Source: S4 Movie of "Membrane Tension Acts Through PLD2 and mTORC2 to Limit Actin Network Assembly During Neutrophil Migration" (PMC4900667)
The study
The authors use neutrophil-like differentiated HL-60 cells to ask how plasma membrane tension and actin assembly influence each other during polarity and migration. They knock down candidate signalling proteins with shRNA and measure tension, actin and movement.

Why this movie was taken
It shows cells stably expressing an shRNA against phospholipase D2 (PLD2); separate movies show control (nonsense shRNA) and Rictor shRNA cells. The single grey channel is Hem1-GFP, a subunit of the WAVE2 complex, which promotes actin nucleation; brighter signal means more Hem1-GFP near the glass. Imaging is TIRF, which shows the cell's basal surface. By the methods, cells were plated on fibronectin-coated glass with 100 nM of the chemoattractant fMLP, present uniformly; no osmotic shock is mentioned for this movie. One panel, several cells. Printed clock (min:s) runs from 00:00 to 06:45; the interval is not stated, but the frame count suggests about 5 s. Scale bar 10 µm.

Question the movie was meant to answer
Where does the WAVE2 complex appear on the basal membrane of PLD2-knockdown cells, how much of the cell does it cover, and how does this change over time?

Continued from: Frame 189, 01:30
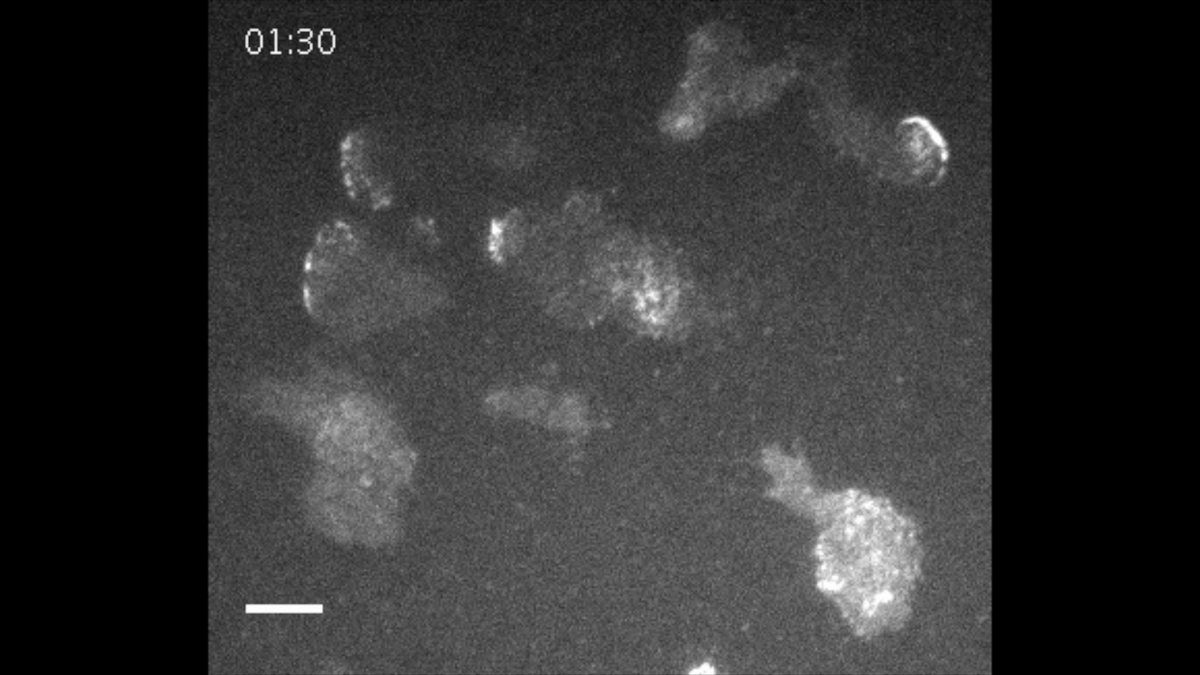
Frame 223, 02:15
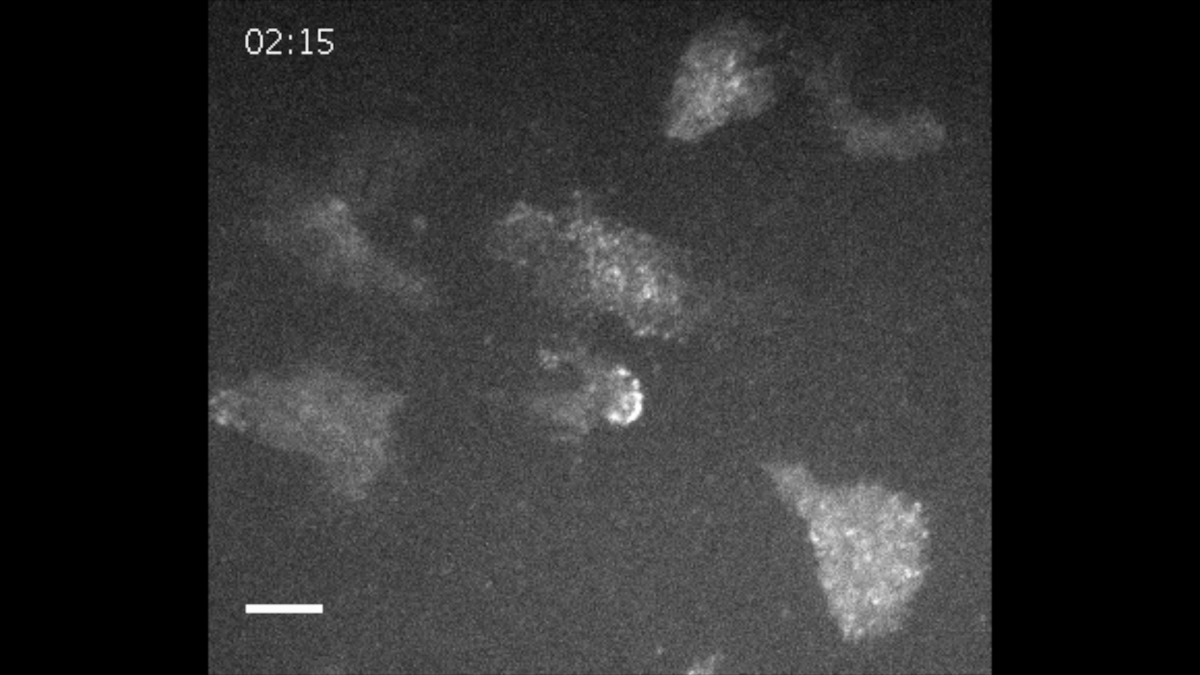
Established fronts are losing WAVE2 while a quiet cell builds a new one, so PLD2-depleted cells can still both extinguish and restart polarity. The lower middle cell, stalled since 00:15, first gains scattered Hem1-GFP puncta along one side. Within about 40 s they gather at one end into a curved cap roughly 7 µm long, and that end advances about 4 µm as the remaining puncta fade. Local reinforcement with loss elsewhere would explain this.

The upper left cell's puncta move toward its neighbour, and a bright line forms where the two meet, then disappears by 02:00. Both fronts go dark and the lower cell narrows. Contact may have halted them, though spontaneous collapse is possible. The central front fades too, by 02:10, and the far upper right cell flares once at its tip without advancing. The left cell recruits at two opposite corners, then keeps one, where WAVE2 travels along the margin to a tip that extends about 3 µm.

The upper middle cell, which brightened at 00:35, flashes across its base at 01:35, 01:55 and 02:15, going dim between. A 20 s repeat in a cell that hardly moves suggests a self-renewing wave. In the lower right cell, bright patches appear successively on one flank, the top and the opposite flank within 15 s, probably a wave circling the base.

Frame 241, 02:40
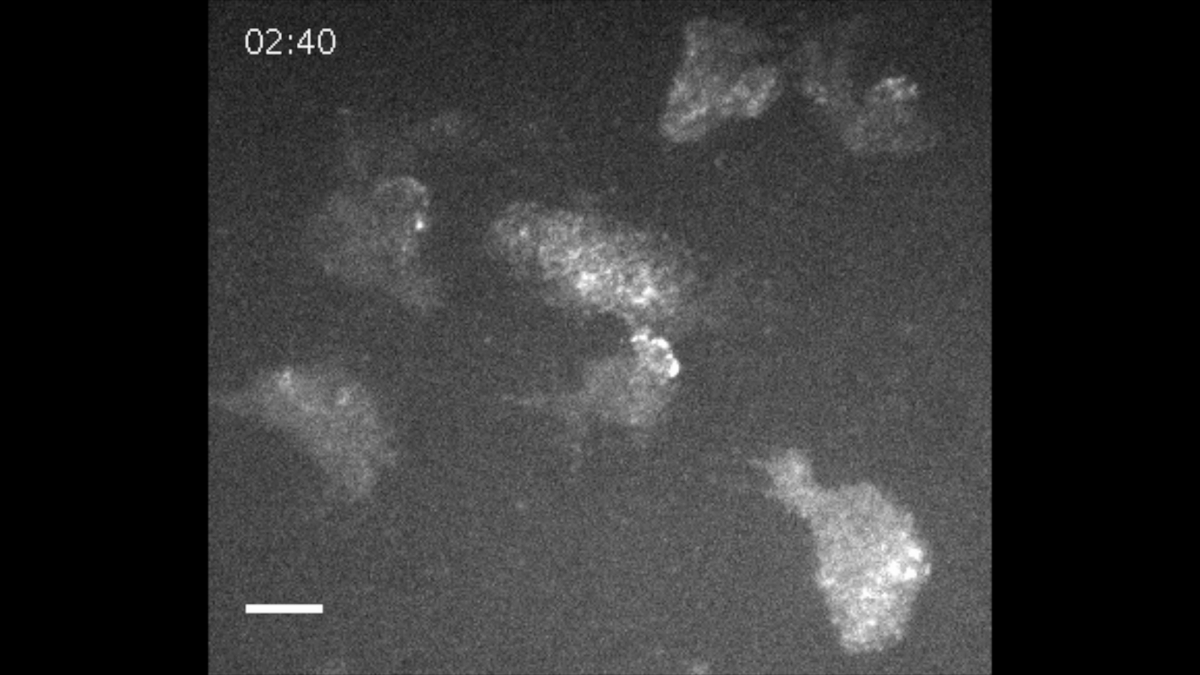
The lower middle cell sustains its new front by re-recruiting WAVE2 at the moving edge, then turns by keeping only one flank. Its edge advances steadily, nearly 5 µm in 25 s, while the Hem1-GFP cap broadens to a roughly 12 µm line with puncta shed behind a narrow dim strip. The lower part then disappears within 10 s, leaving a compact cluster beside the large central cell, as local reinforcement plus trailing inhibition would predict.

The contacting upper left pair recovers: puncta gather on the side facing the central cell, and a rounded lobe with a weak Hem1-GFP arc pushes out. Their collapse was therefore reversible, though overlap hides which cell owns this front. The far upper right cell also restarts, extending about 4 µm sideways from its former tip.

Other recruitment is broad. The central cell brightens across most of its base within 5 s, perhaps partly from closer glass contact. The upper middle cell flashes again at 02:35, once more 20 s after the last flash, which chance changes in glass contact would hardly produce. In the lower right cell, bright zones shift from one flank to the other with little protrusion, supporting a travelling basal wave.

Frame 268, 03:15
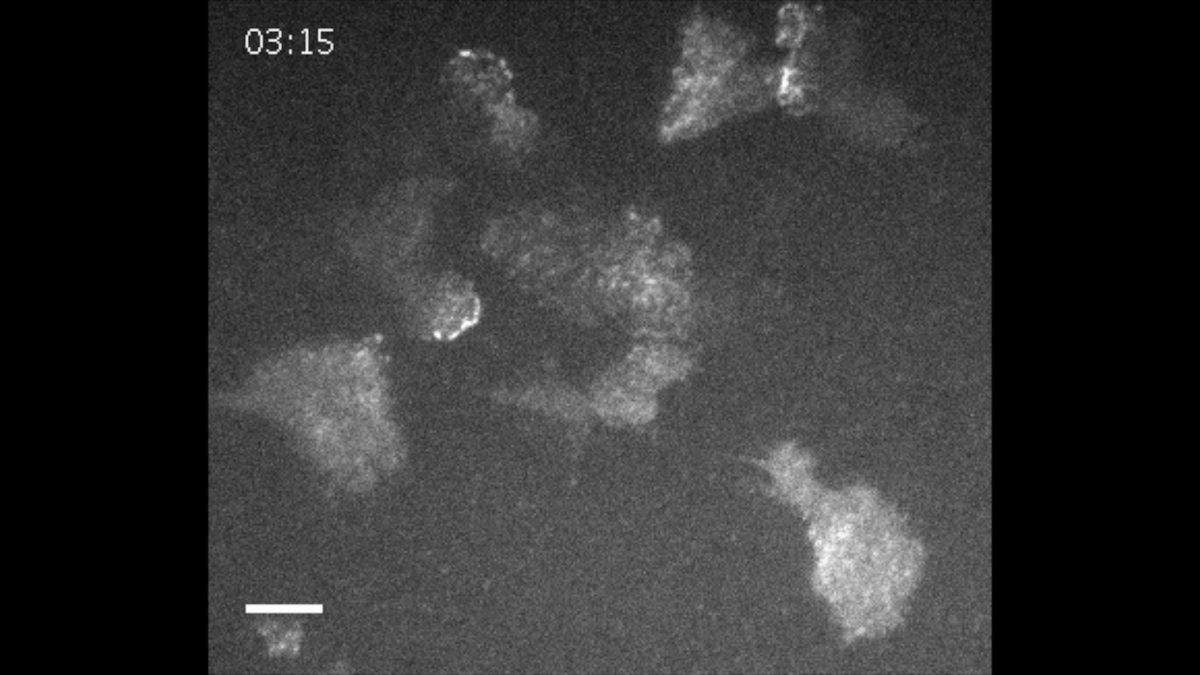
Three cells are running repeated WAVE2 waves across their bases, while others swap one front for another. In the central cell, Hem1-GFP fades first from the far end while persisting near its neighbour. It reignites at the far end at 03:00, fills the base by 03:05, then fades in the same order. This recurrence 25 s after 02:40 favours an excitable wave with a recovery period over changing glass contact alone. The upper middle cell flashes at 02:55 and 03:15, keeping its own 20 s interval, so each cell sets its own rhythm and no field-wide signal drives them. The lower right cell's bright zone crosses from one flank to the other in 10–15 s, again without net protrusion.

The lower middle cell's front flares into a line against the central cell, then breaks up by 02:55 and turns diffuse. Contact may have stopped it.

The upper left pair abandons its lobe; two well-separated fronts replace it, each gaining roughly 5–7 µm, possibly one per cell. The far upper right cell drops its new sideways front and recruits WAVE2 on the side facing the upper middle cell. Cells depleted of PLD2 thus use both confined fronts and whole-base waves.

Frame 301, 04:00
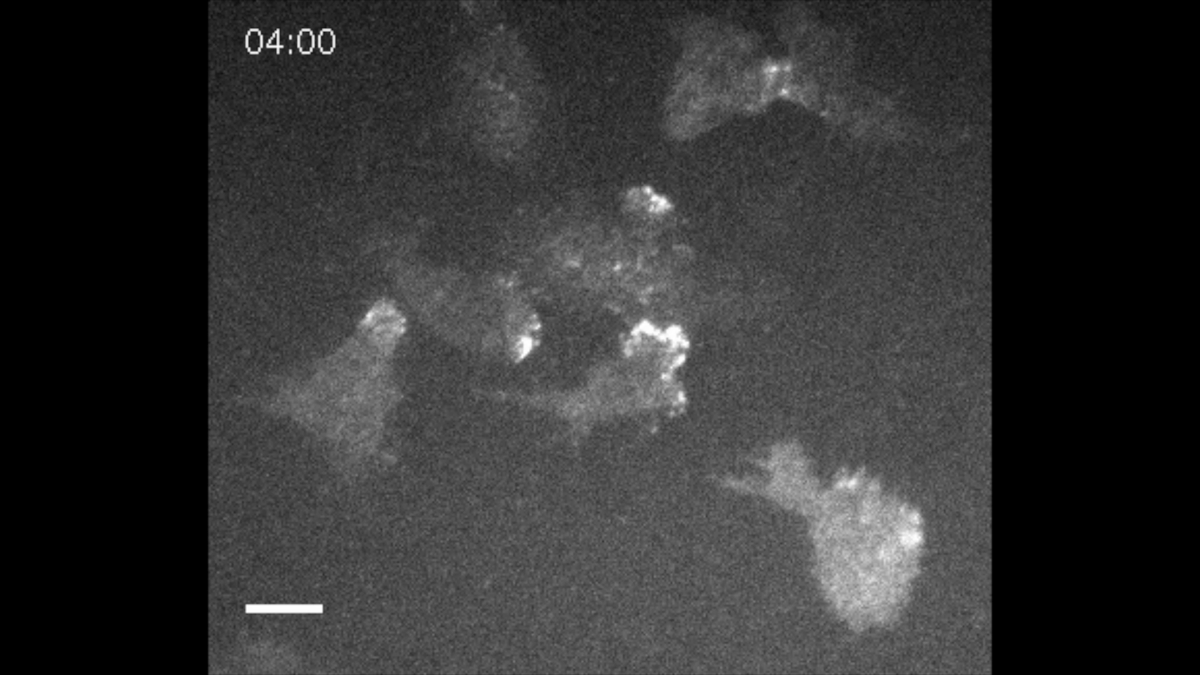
Several cells are replacing broad or failed WAVE2 recruitment with compact fronts, so PLD2 knockdown still permits front selection. The lower middle cell shows the competition: Hem1-GFP gathers at its lower edge by 03:30, appears on the opposite side by 03:35 as the first site wanes, then builds a bright, folded line there. This front faces the central cell, weakening my suggestion that contact stopped its predecessor.

The central cell's base flashes again at 03:30, 25 s after it last filled, fades by 03:45, and flashes a third time at 03:55, more weakly and over a smaller area. So the wave keeps its period while losing strength. The upper middle cell, at 03:35 and 03:55, still repeats every 20 s. Meanwhile a punctate cap forms at the top of the central cell and persists for 30 s, so wave and front can coexist, unless an overlapping cell owns the cap.

The small cell beside the left cell advances about 8 µm as its smooth arc breaks into clusters, then compacts on one flank. The left cell gathers puncta into a cap on a tip extending about 4 µm. The upper left cell loses its front, and the line between the two upper right cells goes dark by 03:35 but is partly rebuilt by 04:00. The lower right cell's bright zones keep shifting between flanks without net protrusion.

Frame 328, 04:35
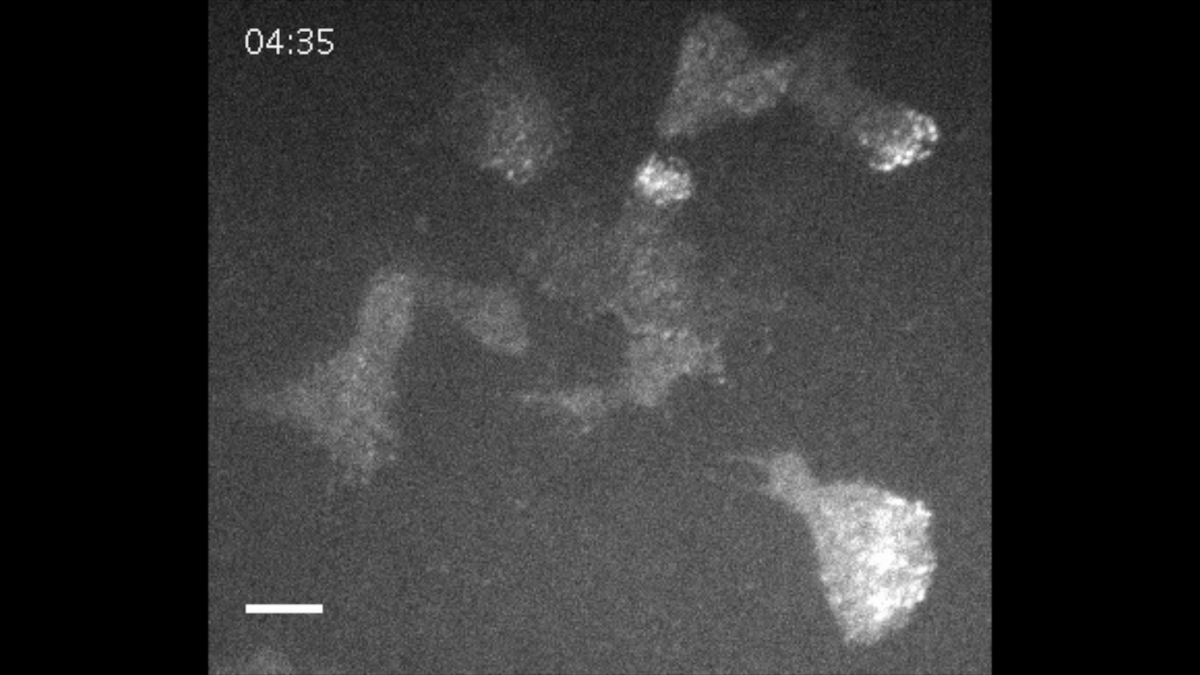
Three fronts burn out while one is rebuilt, which suggests that each patch of WAVE2 recruitment is short-lived in these cells. In the lower middle cell, the folded Hem1-GFP line splits into pieces by 04:10. Only the upper corner keeps a smooth arc, which breaks into puncta by 04:25 and is gone by 04:35. That corner still gains about 4 µm as the tail withdraws. The left cell's cap pushes its tip out by a similar distance before fading, while the small cell beside it goes dark by 04:15.

In the far upper right cell, puncta run along one margin and ignite the tip of its dim extension, building a cap of ring-like clusters roughly 10 µm wide.

The central cell's base does not flash again, so its weakening wave has died out for now. Its cap persists and advances about 3–4 µm, now joined to the body by a dim neck, favouring common ownership. The upper middle cell's wave continues and shows its direction: Hem1-GFP lights the lower part at 04:10 and the upper part at 04:15, and repeats the sweep at 04:25–04:30.

The lower right cell brightens broadly at 04:10 and 04:35, with patches shifting around its rim between; its outline changes little.

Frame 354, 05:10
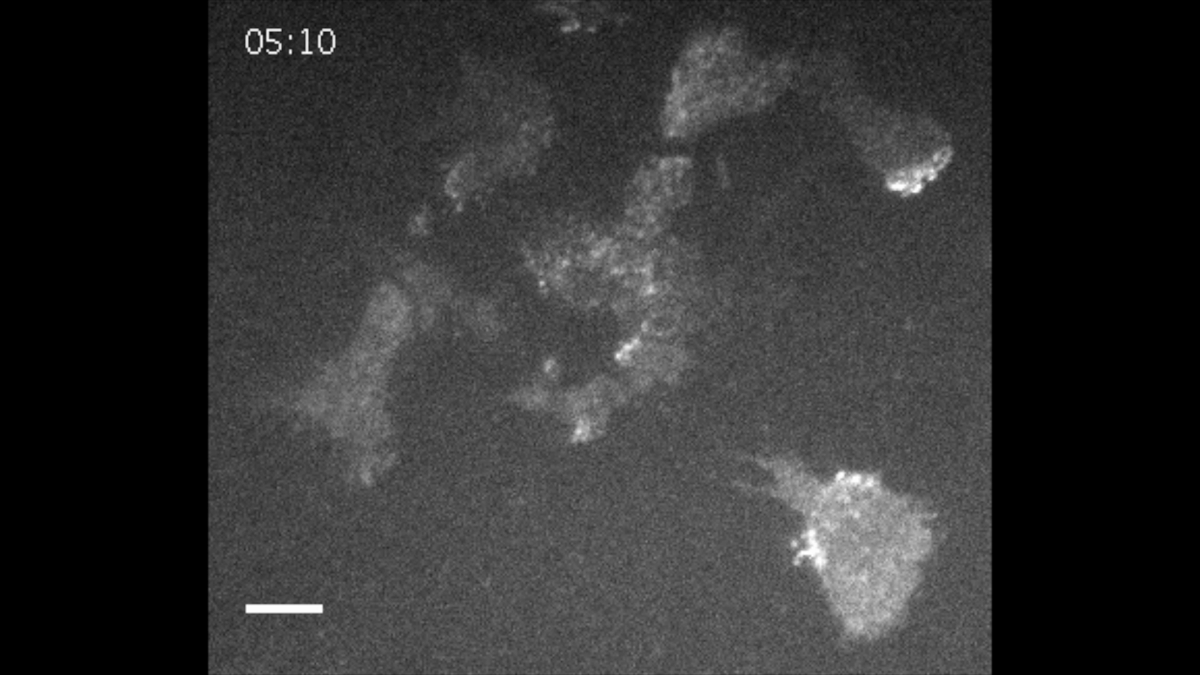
WAVE2 recruitment is collapsing into a line in one cell and splitting between sites in others, so PLD2-depleted cells vary in how well they settle on one front. In the far upper right cell, the ring-like Hem1-GFP clusters merge by 04:50 into a band along the lower leading edge, then narrow to one stretch. That edge gains about 3 µm and the membrane behind clears, as local reinforcement plus trailing inhibition would predict.

The central cell's cap breaks into puncta by 04:50 and fades without advancing, stopping just short of its neighbour. Its base reignites at 04:55, more weakly than at 03:30; the patch hollows and reaches the far margin by 05:10, supporting an outward wave. The upper middle cell's basal wave recurs at 04:45 and 05:05.

The lower middle cell withdraws the corner it had extended, then recruits WAVE2 on opposite sides. In the lower right cell, the shifting basal signal ends as two separate marginal clusters, one pushing out small projections of 2–3 µm. As with its early front at 00:15, WAVE2 gathered at the margin moves this cell's edge where basal WAVE2 does not. The upper left cell starts a new punctate lobe.

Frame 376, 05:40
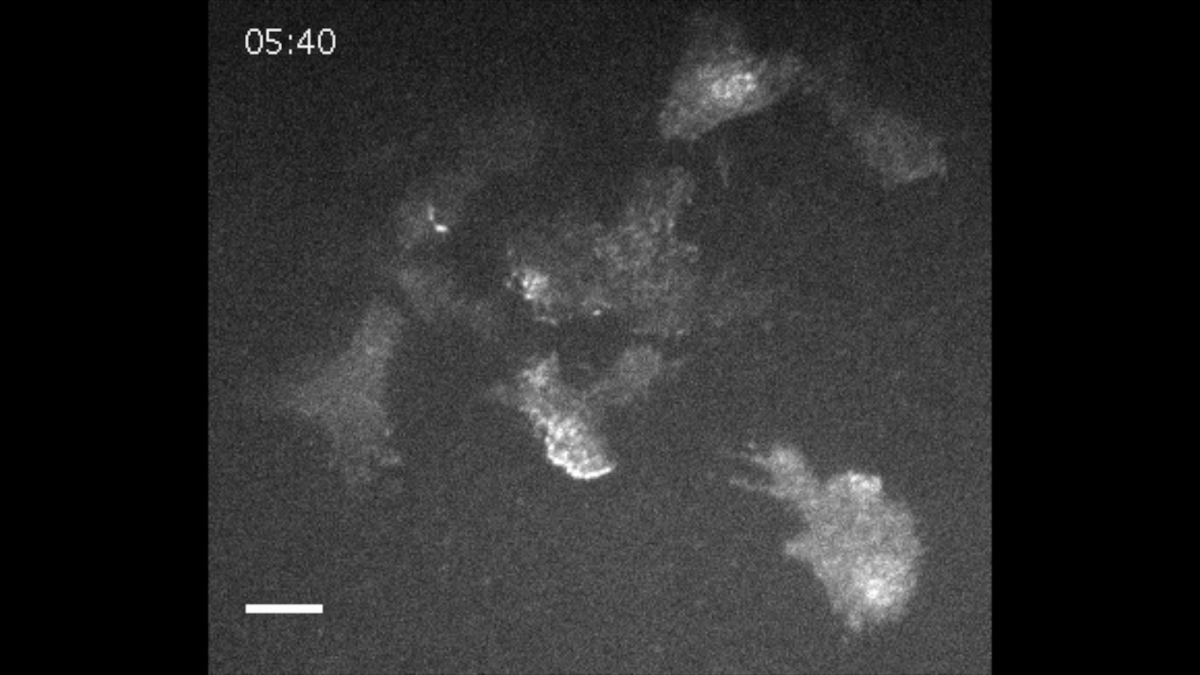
The lower middle cell settles its contest between sites, turning one WAVE2 patch into a full front. Hem1-GFP near the central cell fades by 05:20 while the opposite bump brightens. The bump then rounds up and pushes out about 5 µm, ending with a thin, nearly continuous line at its edge and dense puncta behind. A smaller side patch peaks at 05:30 but makes no front of its own, and the losing arm narrows. Local reinforcement plus competition for a limited pool, or mechanical inhibition, could explain this even with PLD2 depleted.

Elsewhere recruitment is brief. The far upper right cell's band disappears between 05:15 and 05:20, and its edge stops advancing. The central cell's base dims as puncta gather at its far margin, and its former cap reignites around 05:30, then fades. The lower right cell's upper marginal cluster is lost by 05:20 and the puncta on its projection by 05:30, as its signal returns to shifting basal patches; that link to protrusion was short-lived. The upper middle cell's basal wave passes twice more, at about 05:25 and 05:40, the second as an interior patch, without moving its edge.

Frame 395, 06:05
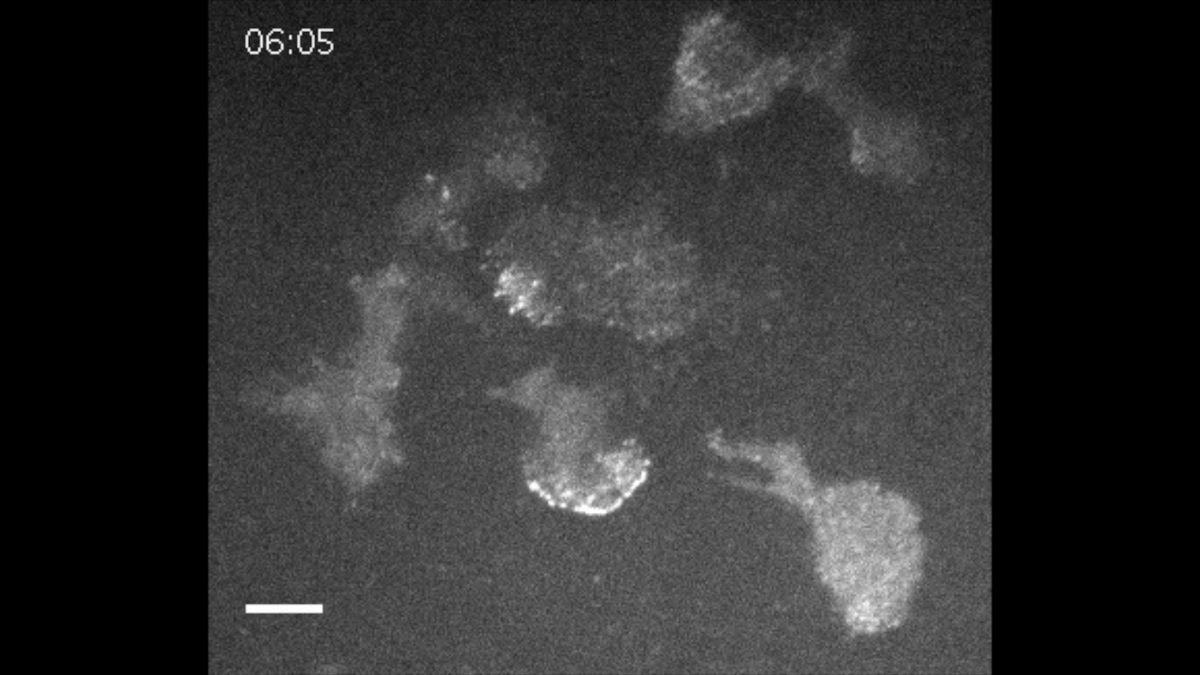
The lower middle cell now holds one front, and the rest of the cell is giving way to it. Its Hem1-GFP line spreads along both flanks into a smooth arc about 15 µm wide by 06:00, while the edge advances nearly 5 µm. The rival arm withdraws, the side patch fades into a dim tail and the membrane behind the arc clears. This is the clearest case yet of a PLD2-depleted cell becoming fully polarised. By 06:05 the arc beads and puncta gather behind one flank, perhaps the start of breakup or a turn.

The upper middle cell loses its interior patch, brightens again at 06:00, then shows a rim around a dimmer centre, consistent with an outward wave followed by inhibition. The central cell's base flares only locally at 05:55, while its far-margin puncta persist and advance 1–2 µm.

The lower right cell's moving patches even out as its body rounds and its thin projections lengthen by about 3 µm, possibly as a trailing tail. Broad basal recruitment still produces little advance there.

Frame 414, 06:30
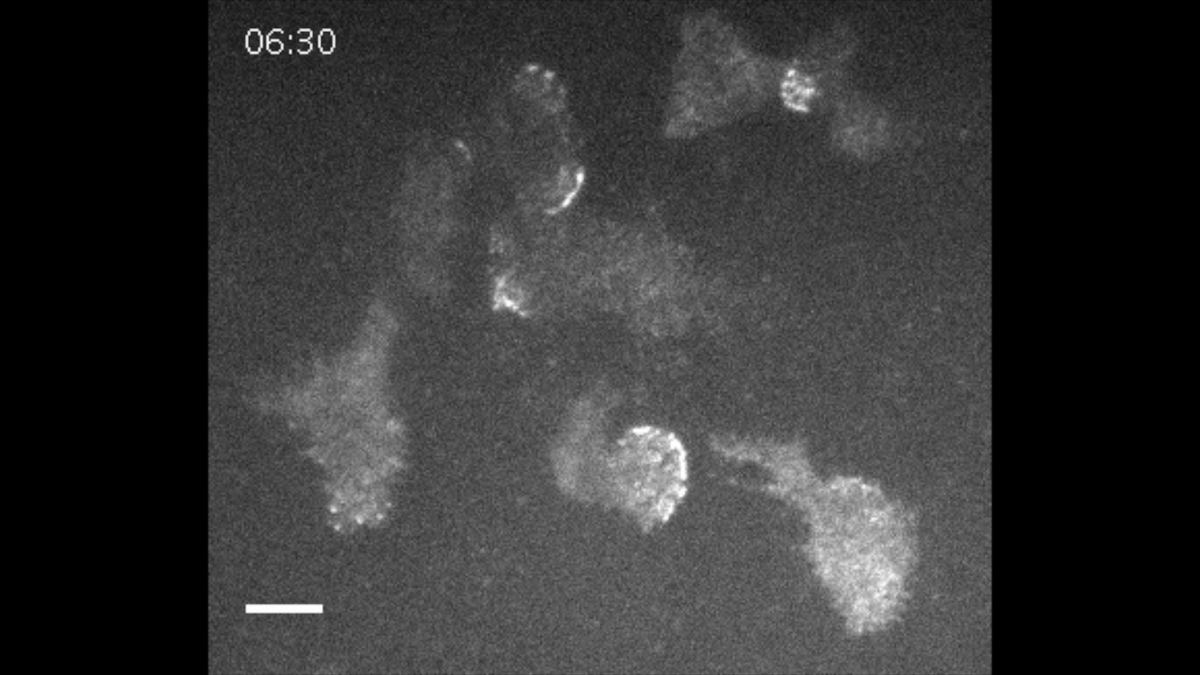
The lower middle cell turns by about a right angle, moving its front along its own margin rather than losing it. The Hem1-GFP arc beads at 06:10. Its trailing flank then breaks into puncta and disappears, while the opposite flank strengthens and pushes out a round lobe, gaining about 5 µm. So the beading I flagged led to a turn, not collapse. Local reinforcement with inhibition of spent membrane would explain this, although the lobe stays full of puncta, so release lags behind advance. The old spur withdraws.

One upper left cell spreads and builds a line beside the central cell, which shifts up its flank as puncta light the opposite end by 06:30: two sites coexist, so selection is incomplete. Its neighbour makes only a weak, brief arc. The left cell gathers puncta at an advancing tip while its far arm retracts.

In the far upper right, puncta on the cell's side fade as a compact patch grows at the junction with its neighbour, ownership unclear. The central cell's puncta dwindle, and the lower right cell's basal patches still shift without advance.

